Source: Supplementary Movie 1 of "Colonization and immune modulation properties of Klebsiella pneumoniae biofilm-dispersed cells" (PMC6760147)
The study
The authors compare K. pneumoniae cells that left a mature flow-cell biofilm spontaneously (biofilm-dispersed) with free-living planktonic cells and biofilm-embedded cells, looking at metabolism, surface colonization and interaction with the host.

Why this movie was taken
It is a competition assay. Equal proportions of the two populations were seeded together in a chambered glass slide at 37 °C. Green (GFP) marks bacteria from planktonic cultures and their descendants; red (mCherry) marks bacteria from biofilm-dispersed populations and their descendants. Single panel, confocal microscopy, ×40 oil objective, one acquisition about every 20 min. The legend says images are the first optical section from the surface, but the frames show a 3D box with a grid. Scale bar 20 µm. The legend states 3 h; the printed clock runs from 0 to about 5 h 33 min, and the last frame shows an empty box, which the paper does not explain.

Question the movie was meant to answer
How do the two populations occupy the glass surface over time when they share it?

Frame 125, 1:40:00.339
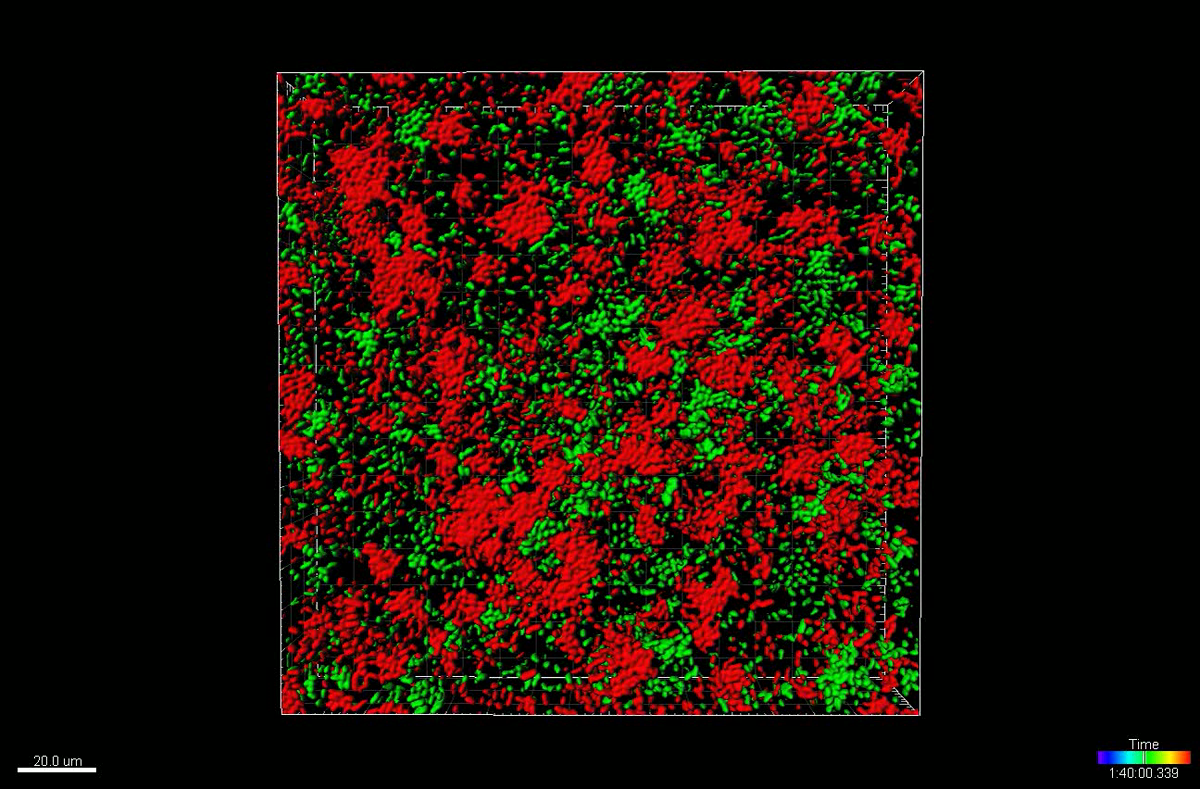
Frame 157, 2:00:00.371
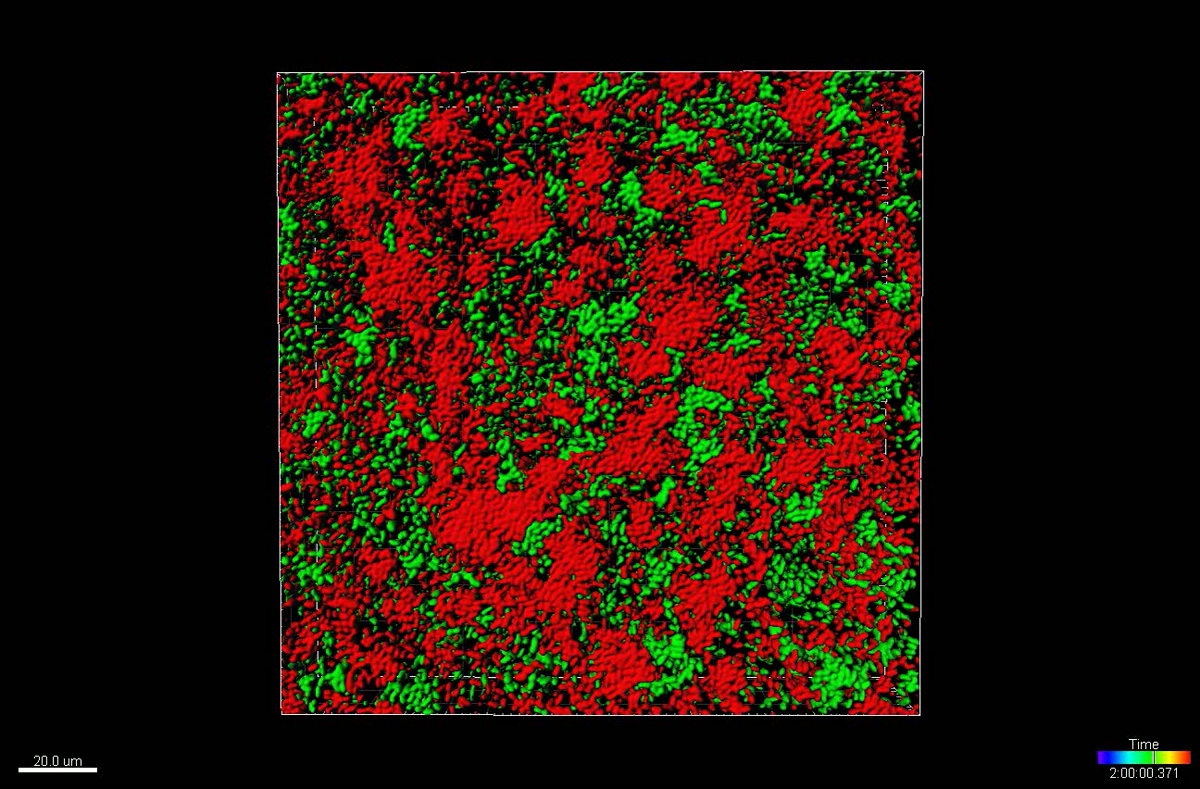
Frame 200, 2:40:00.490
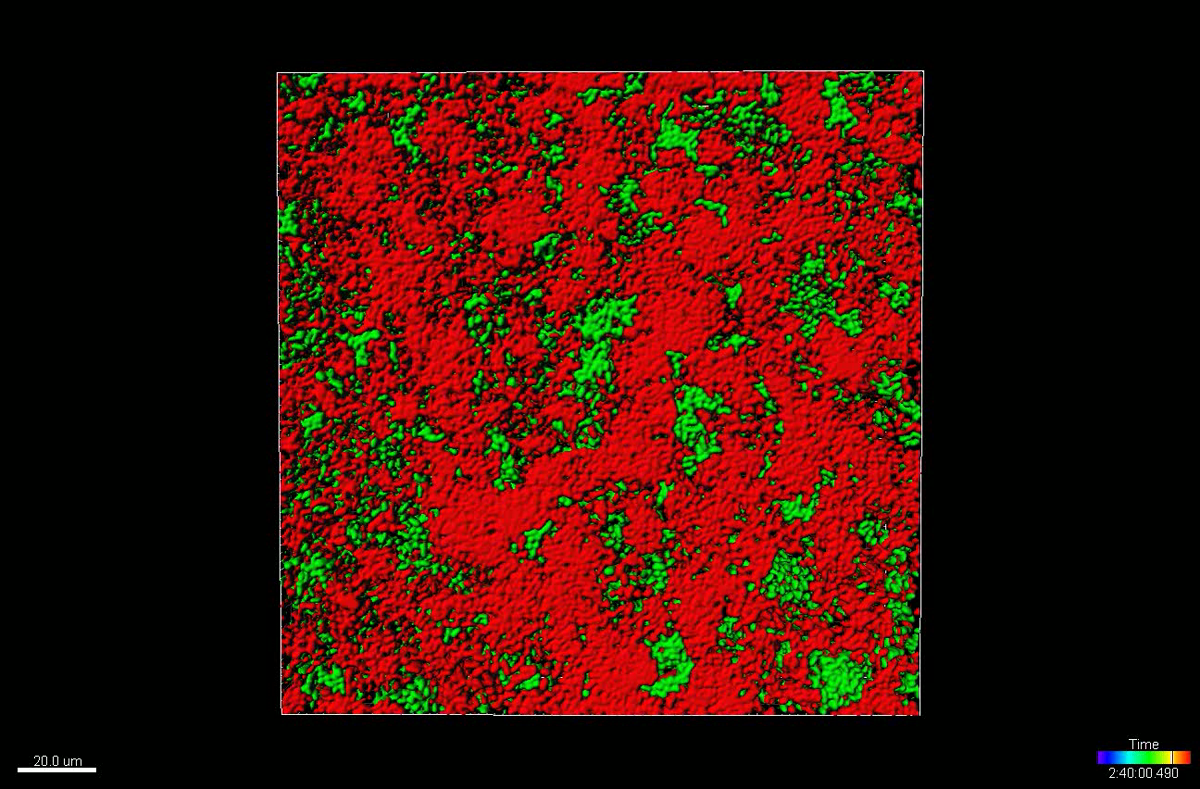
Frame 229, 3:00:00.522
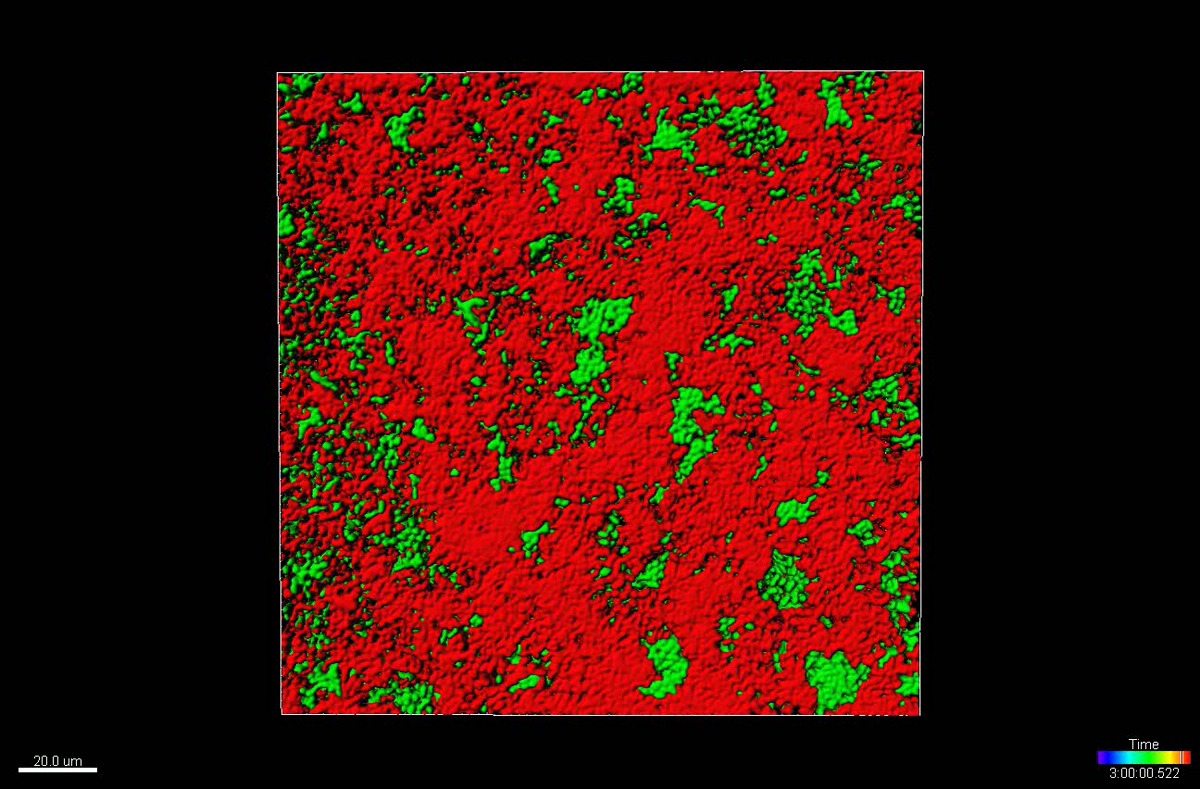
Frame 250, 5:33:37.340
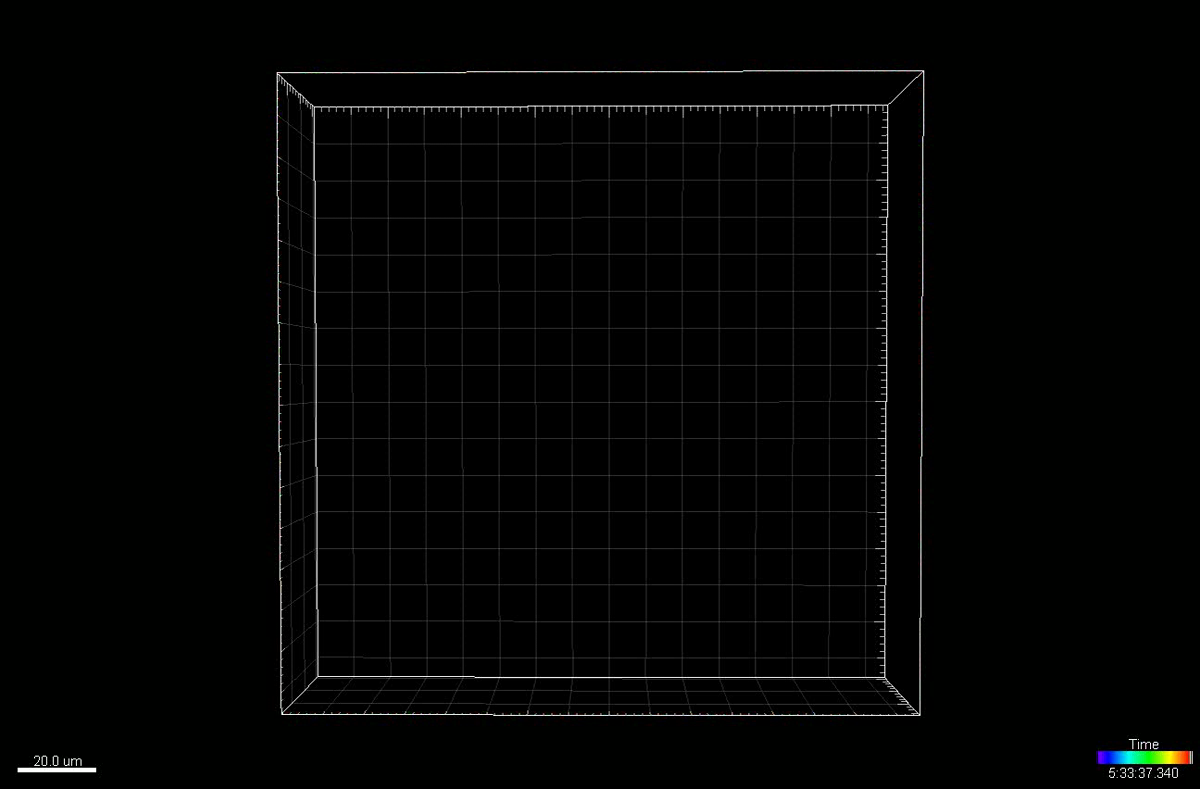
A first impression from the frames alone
Planktonic cells lose ground where they are sparse, while larger sibling groups keep their sites. Seen: from 2 h to 3 h, scattered GFP cells thin out as the mCherry sheet closes, and the larger GFP islands stay in place. By my earlier estimates, GFP cover falls from about 19 to 13%; in the 2 h to 2 h 40 min step, mCherry replaced well over half of the GFP ground where it was sparse but under a tenth where it was dense. Inference: retention may depend on local sibling number, because interior cells do not touch competitors and shared matrix or fimbriae may anchor the group. Contact killing is less likely between sister strains. Bright mCherry rendering could mask isolated GFP cells hardest, so the size dependence could be partly optical.

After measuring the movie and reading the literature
Scattered bacteria lose sites; big groups mostly keep theirs
In one filmed field where two forms of the same Klebsiella share glass, scattered planktonic bacteria lose visible ground to their neighbours while the largest packed groups mostly stay, a pattern that ordinary cell turnover and faster-spreading neighbours largely but not fully reproduce, and part of which may be cells hidden from view.

Limits first. This is one rendered field at 20 min intervals. Single cells cannot be followed: small green objects overlap their later selves no more than chance (150 of 467, chance 133). Raw stacks, label swaps and a planktonic/planktonic movie are not available.

What is seen. From 2 h to 3 h visible planktonic (GFP) cover falls from 19.4 to 12.6% while dispersed-cell (mCherry) cover rises from 48 to 77%. Between 2 h and 2 h 40, 367 of 439 sparse tiles lost GFP cover, keeping 55-59% of it, against 47 of 70 dense tiles, which kept 88%. At least half the area was kept by 17 of 20 groups of 600 px or more, 17 of 37 at 250-600 px, and 80 of 641 objects below 100 px. The observation is confirmed; 'keep their sites' holds for the largest groups only.

What it may mean. Turnover of scattered cells is older than the red sheet: retention rose with density at 60-80 min, for both colours, but vacated green sites then turned mostly black. The net loss in sparse ground is new after 2 h; the sparsest tiles gained before. A model with only local colour and a red advantage, tested on the half of the field not used to fit it, predicts this late loss fairly well, and object size adds nothing to a regression with local surroundings. So contact with spreading red neighbours explains most of it.

Not all. Groups of 250 px or more exceed the model by 7 to 14 points, with intervals above zero, and dense tiles exceed it only late (0.88 against 0.78). The excess for 250-600 px groups was already there at 40-80 min, which points to the stillness of packed cells, and a smoothing model underpredicts still interiors. Sibling anchoring remains possible and untested.

Seen surface is not biomass. Fig 3e plots planktonic volume more than doubling in the same hour, so cells may be out of view. Near the box edge, where only near-front cells show, GFP does not fall (weak). Against simple masking, the view is probably from the glass and the density dependence persists there. Fig 3c shows scattered planktonic cells remaining at 3 h without dispersed competitors, which fits both replacement and masking.

In print. The paper reports the overall outcome and Fig 3f shows the islands, without density dependence. Nearest opened paper: PMC4619000, where large domains outlast a T6SS attacker because loss acts at the interface. What is left as new is the same kind of pattern between two physiological states of one strain.

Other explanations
A. Hidden cells (about 65% that they contribute to the fall in GFP cover; about 20% main cause of the size dependence). FOR: Fig 3e plots planktonic volume in competition rising from about 22,000 um3 (120 min) to about 57,000 (180 min; read by eye, mean n=3, not necessarily this field) while visible GFP area falls by a third. GFP is about 14% of coloured area against about 25% of biomass CFU in Fig 3d. Small GFP objects are sub-cell fragments. In the outermost 3 px ring, where perspective admits only near-front cells, GFP stays 0.116 +/- 0.023 to 0.108 +/- 0.022 while the interior falls 0.182 to 0.108. AGAINST: cells already fill the front face at t=0, so the view is probably from the glass and red above should not hide cells on the glass; density dependence persists near the edge (15, 28, 69, 88% kept at 1.5-5 px, about 1,000 GFP pixels); Fig 3f, labelled first optical section, also shows clustered GFP with few isolated cells. The ring was GFP-poor at t=0 too and dipped to 0.084 at 140 min, so it is weak.
B. Sibling protection or anchoring by matrix or fimbriae (about 20%). FOR: points b-d above. AGAINST: the excess in 250-600 px groups precedes the red sheet; a smoothing model tends to underpredict still interiors; matched size effect fades where nearby red is 30-50% (0.26, 0.41, 0.32). No matrix, adhesin or mutant imaged.
C. Planktonic cells individually less sticky (about 40% as a contributor). FOR: 50-120 px objects kept at 60-80 min: 58% of 156 GFP, 80% of 80 mCherry; authors say planktonic cells are released to the supernatant. AGAINST: chance overlap differs (0.30 vs 0.48), and there is no difference at 0-40 min (77 vs 80%, 82 vs 78%).
D. Contact killing (<3%; inference): same strain, but lysis could not be tested at this interval.
E. Drift, threshold or splice as sole cause (<3%): checked.

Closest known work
Nearest: PMC4619000 (opened in passages): T6SS-sensitive colonies survive above a critical domain size because loss acts only at the interface while growth occurs throughout. Same: small domains vanish, large ones persist beside a stronger neighbour. Differs: killing weapon, V. cholerae versus E. coli, growing colonies. Left as new: the pattern between planktonic- and biofilm-dispersed-derived cells of one Klebsiella strain on glass, without a known weapon; one field.
PMC9122948 (opened in passages): founder position and access to free space decide B. subtilis colony biofilms; the stronger strain invades along boundaries; mm scale.
PMC4807362 (opened in passages): P. aeruginosa aggregates beat surrounding single cells at high density, through height and nutrient access, not site retention.
PMC5623813 (opened in passages): simulated EPS+/EPS- competition with aggregates; detachment not included.
PMC9307998 (opened in passages): motile versus nonmotile E. coli surface dynamics; motility-based.
PMC5856753, PMC5569112: abstract listings only, adhesion in microcolonies; matrix swelling and cheater exclusion.
No paper found measuring site retention against sibling number for planktonic versus dispersed cells.

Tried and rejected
My first version said the pattern existed before the red sheet closed; only gross turnover did, and it compared a 20 min with a 40 min step. Like-for-like 40 min steps show the net sparse loss only after 2 h. Its by-size model comparison included the fitted half; replaced by cross-fitting between halves. Its '100% of large objects overlap' is near chance for large objects (16 of 16, chance 15), so 'keeps at least half' is used instead. Phase correlation failed in early steps; overlap maximisation used. A first border-strip test gave a strong edge deficit; with fitted edges and bootstrap it is only suggestive. Brightness as a depth cue: dim objects of 20-250 px are lost more, 8-20 px less, not decisive. Late size-matched GFP/mCherry comparison is uninformative because chance overlap for red reaches 0.80-0.89.

